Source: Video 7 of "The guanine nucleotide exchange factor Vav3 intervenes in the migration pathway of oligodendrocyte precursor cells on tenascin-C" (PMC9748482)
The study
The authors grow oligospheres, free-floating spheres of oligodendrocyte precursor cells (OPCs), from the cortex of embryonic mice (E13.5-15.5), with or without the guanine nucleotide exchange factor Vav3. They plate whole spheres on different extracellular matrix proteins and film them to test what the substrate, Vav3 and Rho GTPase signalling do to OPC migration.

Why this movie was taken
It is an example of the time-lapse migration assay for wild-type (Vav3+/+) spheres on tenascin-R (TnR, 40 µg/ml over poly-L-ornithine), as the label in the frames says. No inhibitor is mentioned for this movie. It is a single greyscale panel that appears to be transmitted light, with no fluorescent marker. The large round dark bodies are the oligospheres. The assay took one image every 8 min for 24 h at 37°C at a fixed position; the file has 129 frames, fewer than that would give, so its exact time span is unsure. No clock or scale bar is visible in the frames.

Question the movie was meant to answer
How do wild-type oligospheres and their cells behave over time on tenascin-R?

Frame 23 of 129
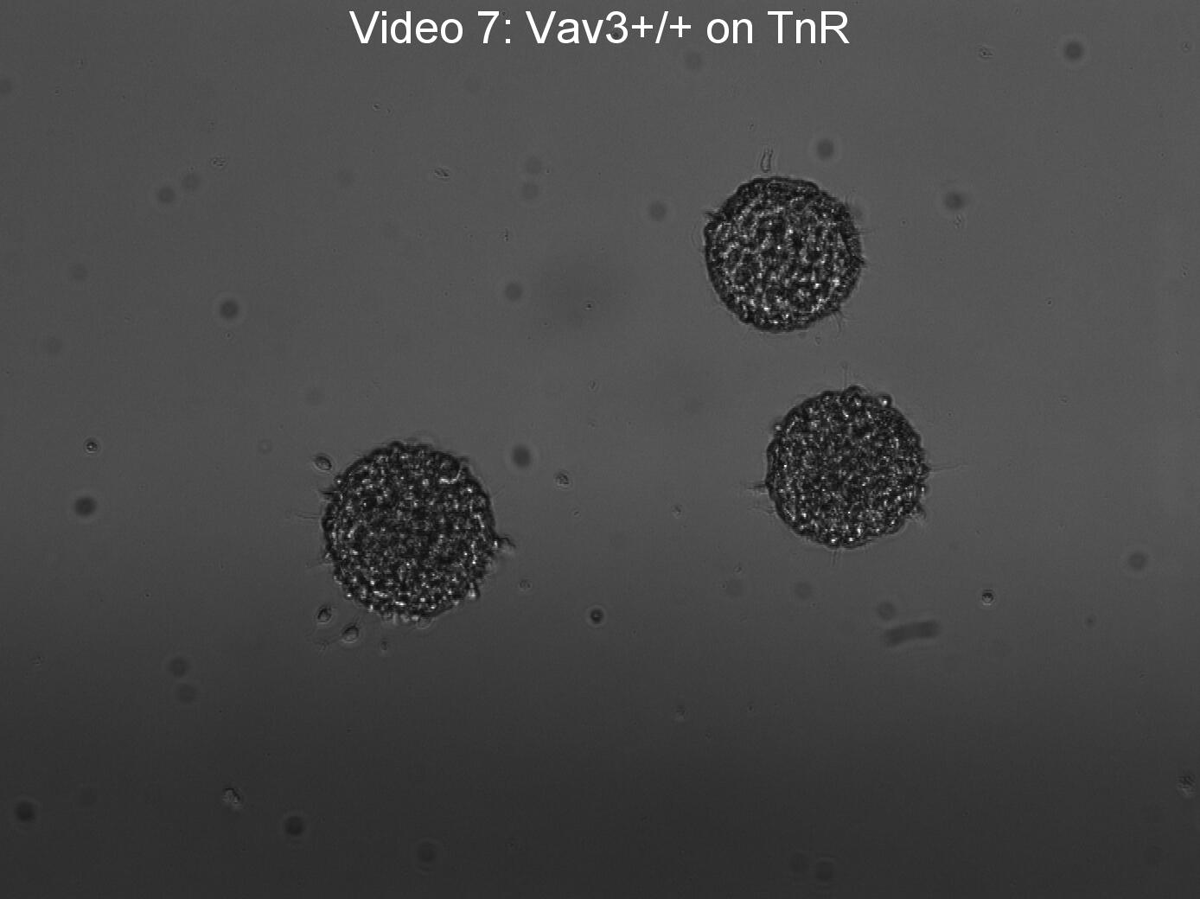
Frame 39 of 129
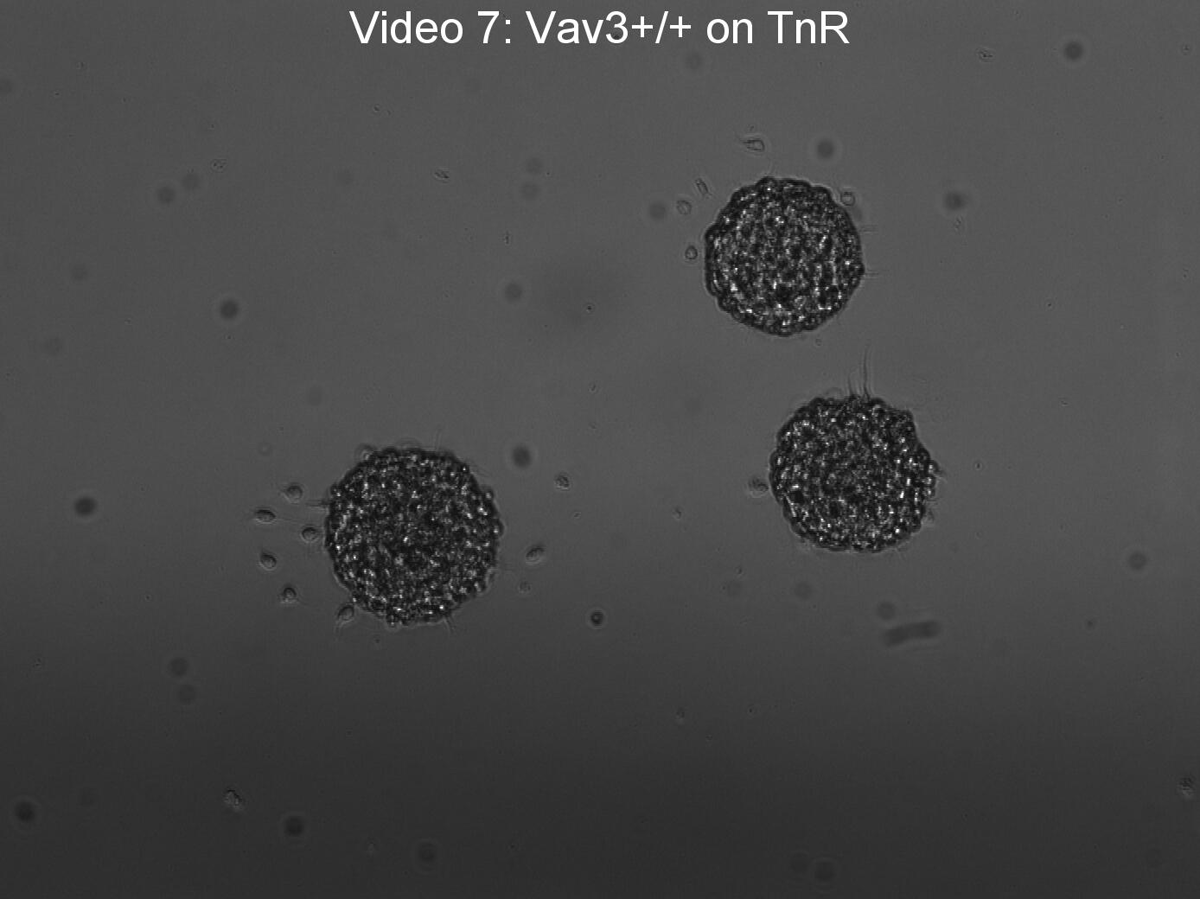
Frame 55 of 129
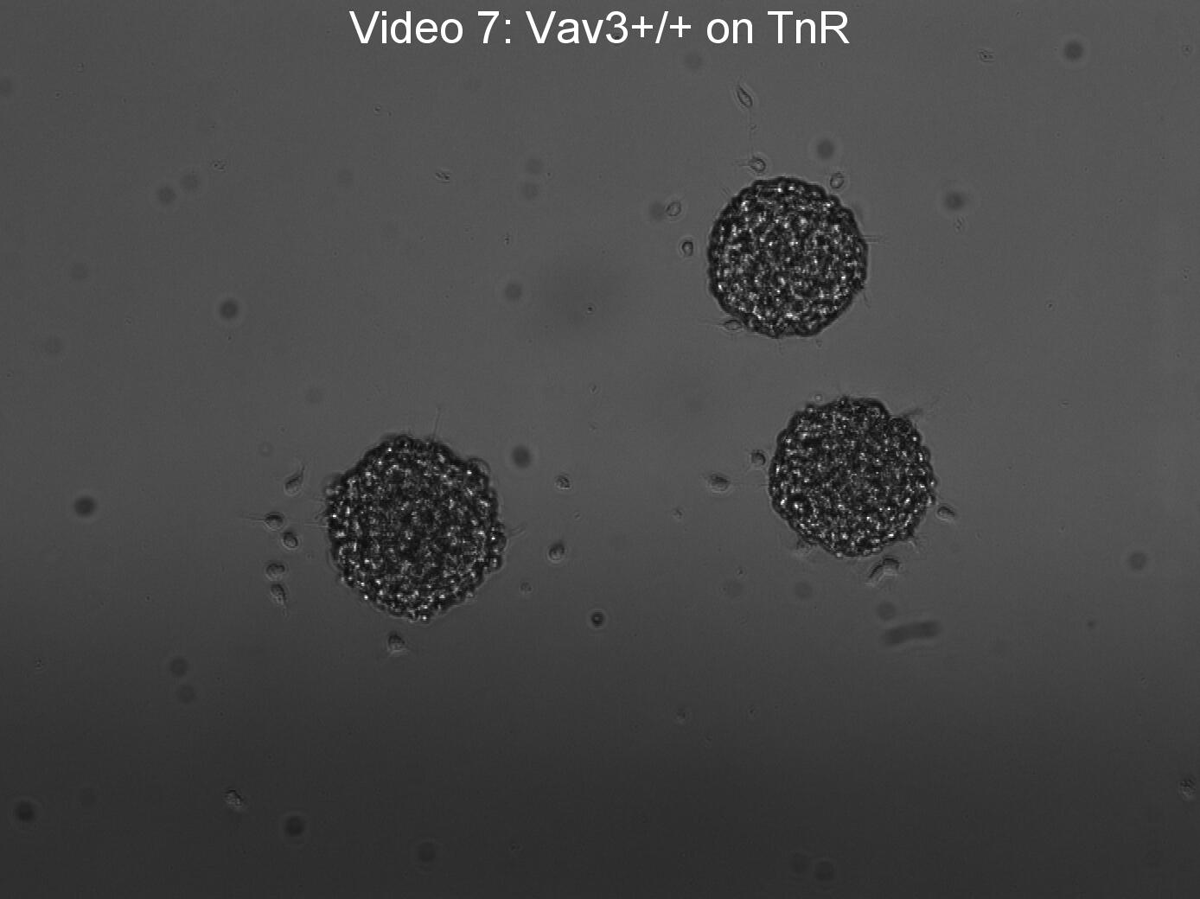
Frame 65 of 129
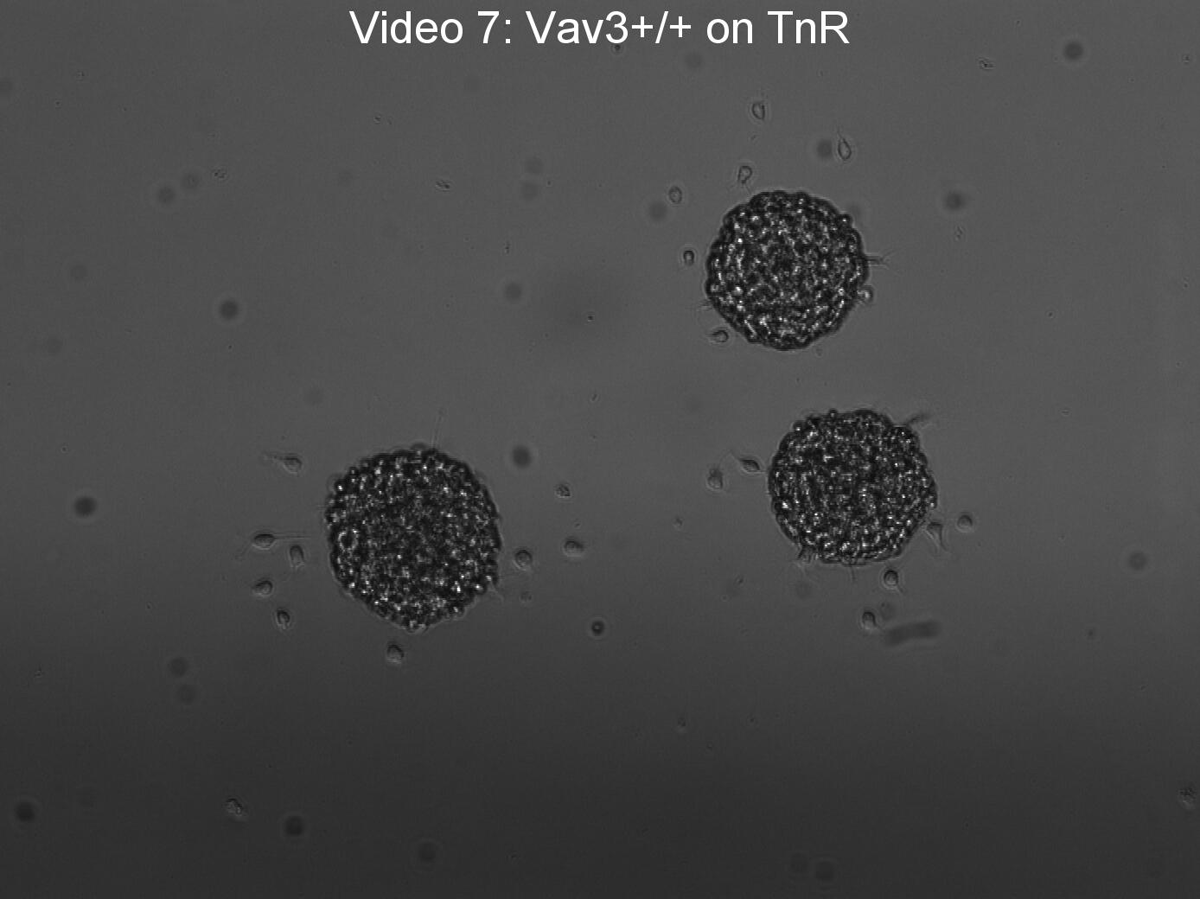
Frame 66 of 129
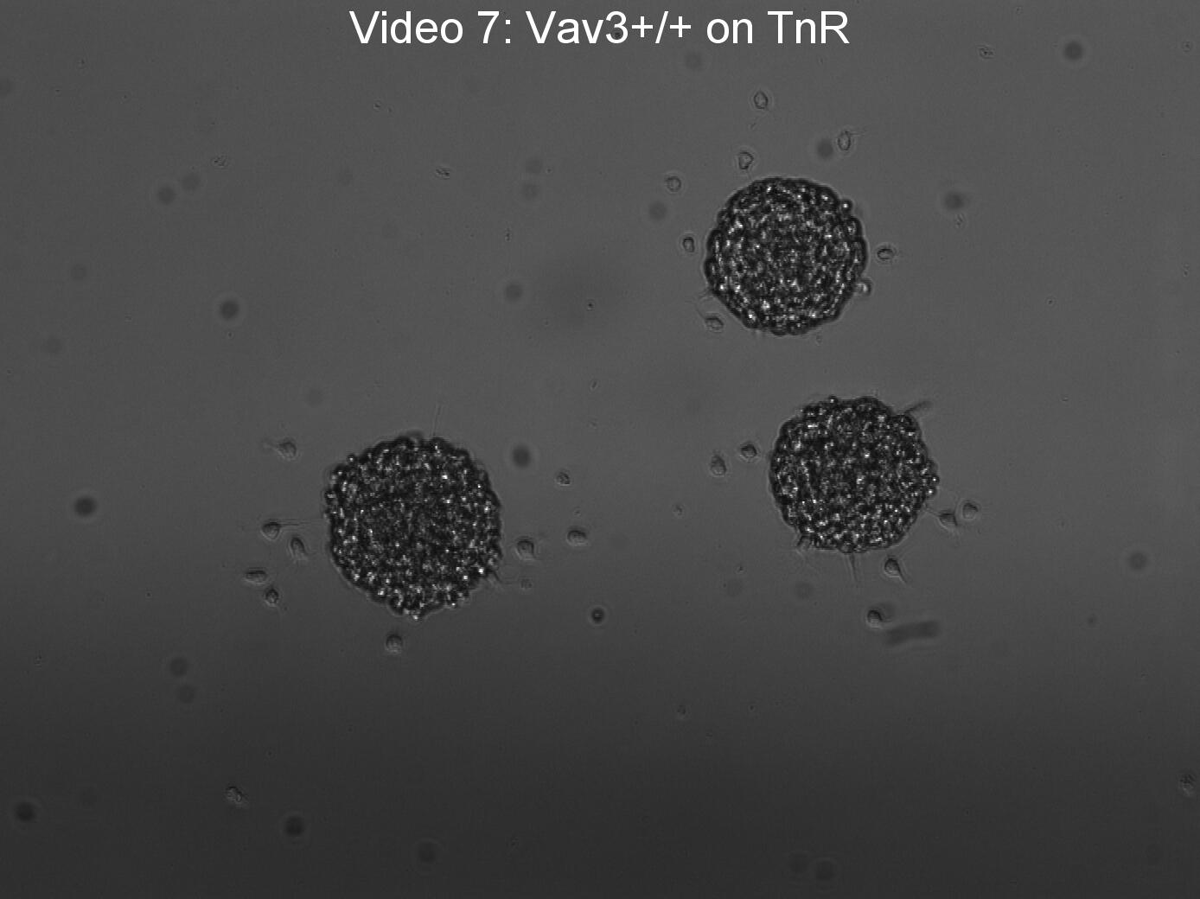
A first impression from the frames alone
Cells that vanish at the rim may crawl under the sphere's overhang, not rejoin it. Several emigrants reach the rim and become indistinct, which the notes read as probable reincorporation. A compact ball usually touches the floor over an area smaller than its projected outline. A cell still on tenascin-R could therefore slip beneath the overhang and disappear in transmitted light. The same geometry means some process-first exits could be cells already on the floor emerging from below. Sites with repeated exits might then be the same cell going in and out, so counts of release and return could both be inflated.

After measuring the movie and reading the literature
Cells vanish at sphere rims; destination cannot be seen
Eight cells that had crawled out of three balls of brain precursor cells came back to the edge and vanished from view, and the flat image cannot tell whether they rejoined the ball or slipped underneath it.

The test that would decide this, a view of the underside of the sphere, cannot be run on these movies, and no measurement here shows that cells go under the ball.

What is seen is simple. Following the rim of each sphere and checking each case frame by frame, eight cells that had left the three spheres came back to the rim and were lost from view: five on the left sphere, two on the right, one on the top. They were picked by eye; a ninth stayed visible at the rim. The same loss occurs on tenascin-C (two events) and poly-D-lysine (one event), so it is not special to tenascin-R.

Some details fit a cell slipping behind an opaque edge. In three of eight the soma keeps a clear outline while overlapping the rim, and is gone within one or two frames. None of the eight left a lasting bump. But a cell moving into the ball would leave no bump either, and the test missed half the cells while they were plainly visible. The published scale bar makes a sphere about 210 um wide, so an undeformed ball would leave room for cells beneath; that is inference, as the contact area is unknown.

Several measurements went against the first reader. The rim is as sharp as the floor cells, so the overhang was not shown. Joint jumps of the spheres, which looked like rocking on a narrow foot, are stage jitter shared by floor cells. Most directly, returns were not followed by exits at the same place more often than chance: one of eight within 16 frames and 20 degrees, with 1.9 expected, and no excess in five other windows. Follow-up after the latest returns was short, so this is a small test. In two of eight cases the neighbouring exit was a different cell, since both were in view together. One case on the right sphere is undecided: processes stood at the site from frame 84 and a cell emerged nearby at 95-99. One tenascin-C cell, hidden about frame 118 and apparently out again at 119-122, is a likely in-and-out event, but unlabelled.

The source paper counts outside cells and tracks far ones. None of its six figures shows the underside, and no passage found mentions returns. One other spheroid paper measured only the visible outer border. The caution is sensible and ordinary for opaque spheroids. The destination stays unknown, and I score it low.

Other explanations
1. Cells crawl under the overhang. For: clear outline until loss (3 of 8), no lasting bump (0 of 8), room by geometry. Against: overhang not shown (no focus difference). About 0.45 for a typical event.
2. Cells rejoin the ball. For: contact with the rim before loss; cohesion of spheres is established knowledge. Against: no lasting bump, but moving inward would leave none, and the bump test detects only 4 of 8 visible cells. About 0.45.
3. Death, detachment or stage jitter. Against: loss occurs at the rim with the soma visible up to it; jitter is shared and removed by sphere-relative tracking. About 0.05.
4. Repeated exits at one site are the same cell. Against: 1 of 8 returns followed nearby within 16 frames, not above chance 1.9; in 2 of 8 (left 44-45, top 109-111) the next cell or its process was already outside while the first was in view. Undecided in 1 of 8 (right, 84 to 95-99). One TnC cell (Video 6, hidden about 118, soma at the same spot 119-122) is a likely case, unlabelled. As a general rule about 0.1; for that one TnC event about 0.65.

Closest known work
Nearest opened: PMC9748482 (source; same assay and field, reports outward migration, not returns). PMC8378843 (opened, keyword passages): lung cancer spheroids spreading on plastic or collagen; 'contact area' is taken from the visible outer front, so it does not measure true contact under the ball; no passage found on return or cells underneath. Not opened, opening only: PMC10690954 (spheres adhering and spreading, time-lapse), PMC4404621 (sphere-derived OPCs in electric fields). What is left as new: only the count of 8 returns in this field and the caution that their fate is hidden. Four searches are a limited basis for absence.

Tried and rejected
Sphere sway as proof of an overhang: rejected, floor cells shift too and the fixed spots are dirt in the optics. Rim defocus as proof of height: no difference. First silhouette test: invalid, outline noise 12-13 px; its replacement is weak. Same-site re-exit as evidence of one cell going in and out: not above chance. Sphere growth as a sign of re-entry: not usable, one cell is about 1% of the projected area.

